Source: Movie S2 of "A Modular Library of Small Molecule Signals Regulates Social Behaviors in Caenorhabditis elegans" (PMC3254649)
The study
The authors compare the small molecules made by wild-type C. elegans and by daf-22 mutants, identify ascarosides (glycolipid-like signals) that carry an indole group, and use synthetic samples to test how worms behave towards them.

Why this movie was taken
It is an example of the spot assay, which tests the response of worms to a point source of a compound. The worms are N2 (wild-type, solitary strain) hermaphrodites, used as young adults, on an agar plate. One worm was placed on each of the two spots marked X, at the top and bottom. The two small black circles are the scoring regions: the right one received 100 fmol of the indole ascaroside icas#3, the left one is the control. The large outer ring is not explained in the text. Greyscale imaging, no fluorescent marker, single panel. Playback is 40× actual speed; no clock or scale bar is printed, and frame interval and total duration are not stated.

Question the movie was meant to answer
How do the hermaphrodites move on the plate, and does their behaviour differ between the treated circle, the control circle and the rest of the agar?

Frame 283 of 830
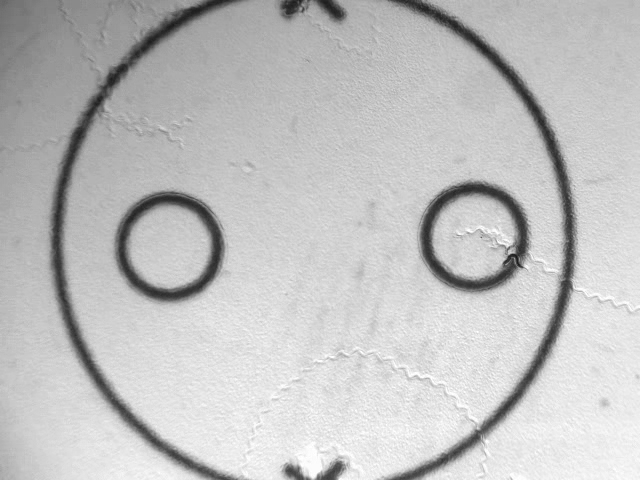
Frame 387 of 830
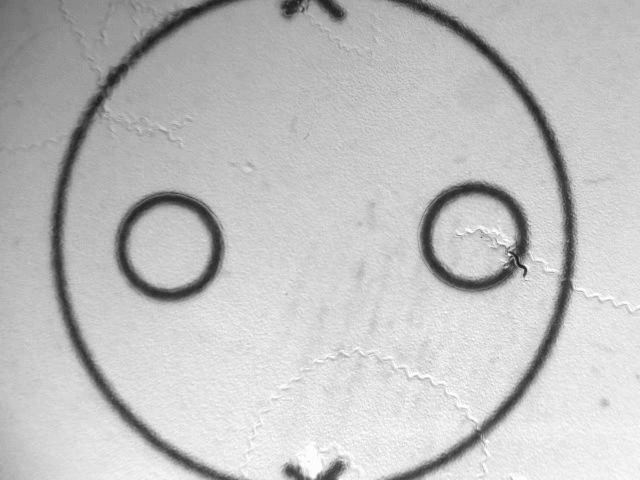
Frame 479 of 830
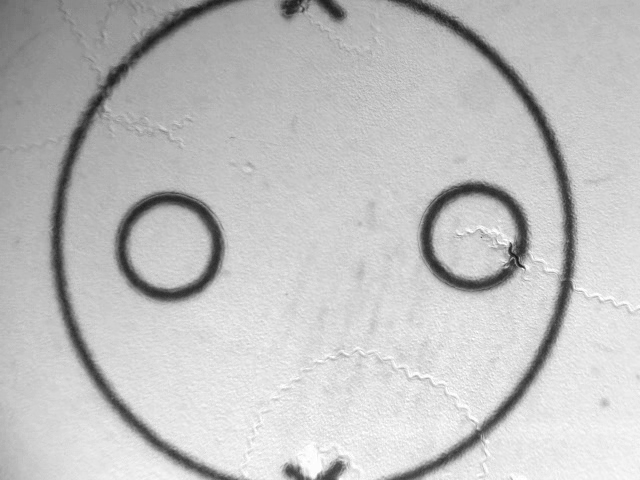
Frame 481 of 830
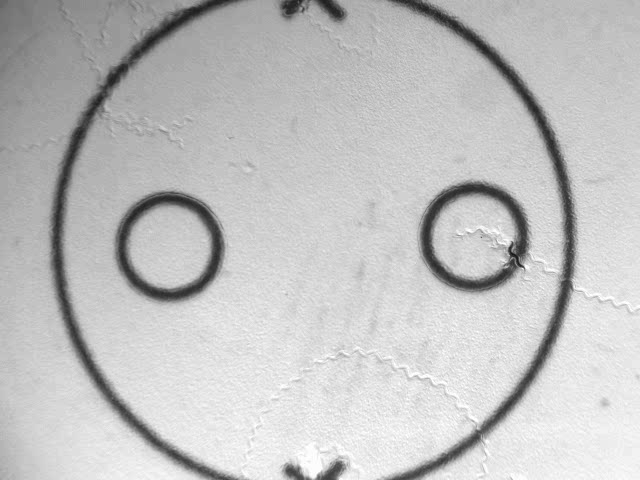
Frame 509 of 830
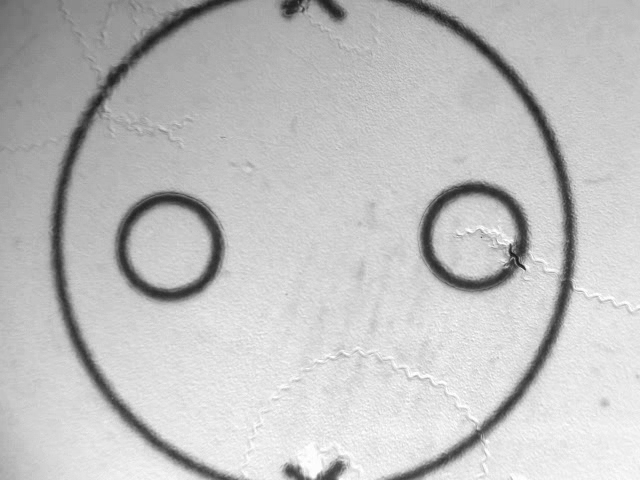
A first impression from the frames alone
Long dwelling keeps the head at or inside the margin while the tail rests outside. Seen: after backing to the margin, the worm lies across it for hundreds of frames. In nearly all sampled frames from about 261 to 758 its head end is on the inner side of the mark and its tail is outside. Established: the amphid chemosensory endings are in the head and the phasmid endings in the tail. Inference: the notes' 'outward drift' may mislead if judged by the body, because the main sensory end stays at the treated edge. The worm could be holding its head at a preferred concentration, or comparing head and tail input. Simply having entered head first and then backed out would also give this orientation.

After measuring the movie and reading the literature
Worm rests half-in, half-out after backing up
One worm that entered a pheromone spot head first backed up until it lay across the drawn edge with head inside and tail outside, and this looks more like a by-product of slowing and backing than of holding its head at a favoured level, although one worm cannot settle it.

What cannot be tested comes first: this is one worm in one movie, with no solvent-circle dwelling, no measured chemical field and no manipulation of tail neurons. The posture is seen; its cause is not.

The first reader is right about the posture. The worm enters the treated circle head first, nears the centre and backs along its own track without turning. From frame 261 to 759 part of it lies inside the ink band and part outside in 95% of 250 measured frames, without a break from 383 to 771. The head curls onto the ink at about 279-333 and is on it again at 367-381. Before about 250 the tail is still on the ink.

The reading that the head is being held at a favoured level is not supported, though not excluded. The innermost point also moved out before the dwell, its medians going from 5 to 21 to 33 to 37 px in a ring of radius 49 px. So the outward drift is not a false impression from judging by the body. In the quiet period the tail is steadier than the inner end (SD 0.97 against 2.14 px), and the two ends tend to shift together (Spearman 0.25-0.33). Near the end the head leaves.

Two measurements go the other way. During the dwell there is no steady outward trend. And in 8 of 8 outward slips that I picked, the worm came at least partly forward again, often in the same groove. Position-holding would give this; so would ordinary short reversals in a well-worn groove.

The posture is not repeated. Of five long dwelling bouts in S1, S3 and S5, none straddles the edge: three are inside and two well outside. S1 has the same dose.

The plainest account is that the worm went in head first, slowed, backed up and came nearly to rest still facing inwards. The paper reports that icas#3 on uniform plates increases stopping, and at some concentrations slows forward movement and raises reversals, the last two being lost after ASK ablation. Applying that to this worm is inference.

The spot-assay figures give only time in zones. No statement on head and tail placement was found in the text searched. The nearest opened papers on head and tail sensing concern repellents, or males with another pheromone. What is left as new is a single posture, and the question of how a straddling worm should be scored.

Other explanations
1. Worm holds its position, possibly its head, at a preferred concentration. For: inner point stays at about 31-39 px through 261-759; 8 of 8 picked slips show some return. Against the head being the held part: tail SD is smaller (0.97 v 2.14 px), although foraging head swings alone could do this; the ends shift together; the head leaves at 813-829. Same-dose S1 bouts centre at mid-body medians of 20-28 px, but their head ends were not all identified. The chemical field is unmeasured. Probability 0.16.
2. Head-tail sensory comparison. For: radial alignment here; known for repellents. Against: late S1 dwelling has a median radial span of 8.8 px for a 25-px worm, and S5 resters have differences between the end medians of about 17 and 2 px. Nothing here tests the tail. Probability 0.05.
3. Mild repulsion by too much compound, as the paper describes for the ascr#3 mixture. For: less mean zone-A time at 100 than 10 fmol. Against: 100 fmol is still attractive, no ascr#3 was added, and 2 of 2 S1 bouts stay inside. Probability 0.05.
4. The agar, ink or the worm's own groove holds it. For: slips return to the same groove. Against: worms cross the ink in checks. Groove not tested. Probability 0.04.

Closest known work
PMC3254649 (source; opened): nearest. Same compound and assay; reports time in the spot, stopping, slowing, reversing and ASK/AIA dependence. Left as new: only the posture of one worm.
PMC5584987 (opened): head and tail drop tests show amphid and phasmid sensing of repellents in hermaphrodites; here the compound is an attractant and the tail is untested.
PMC13013886 (opened): males use head AWA and tail PHD neurons for a volatile non-ascaroside pheromone; authors argue against relying on simple head-tail concentration comparison. Different sex, signal and tail neuron. It cites Hilliard et al. 2002 on head-tail integration of repellents, not opened.
PMC10752585 (abstract only): low-arousal dwelling suppresses food leaving; no pheromone spot.
Five searches gave no paper on this posture at an icas#3 spot.

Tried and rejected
First tracker misled by dark track shadows (constant 29.4 px); replaced by a stricter threshold with overlay. First S5 track locked on the outer ring (length 414 px); replaced by worm boxes. Drift and repeated frames excluded. My earlier wording that reversals outrun forward runs, and that the drift is monotonic, is withdrawn: reversals were not counted and the dwell shows no steady trend. Slips were picked, not detected automatically, and the correlation has no valid p value because frames are not independent. Times are in frames because the frame interval is not stated.

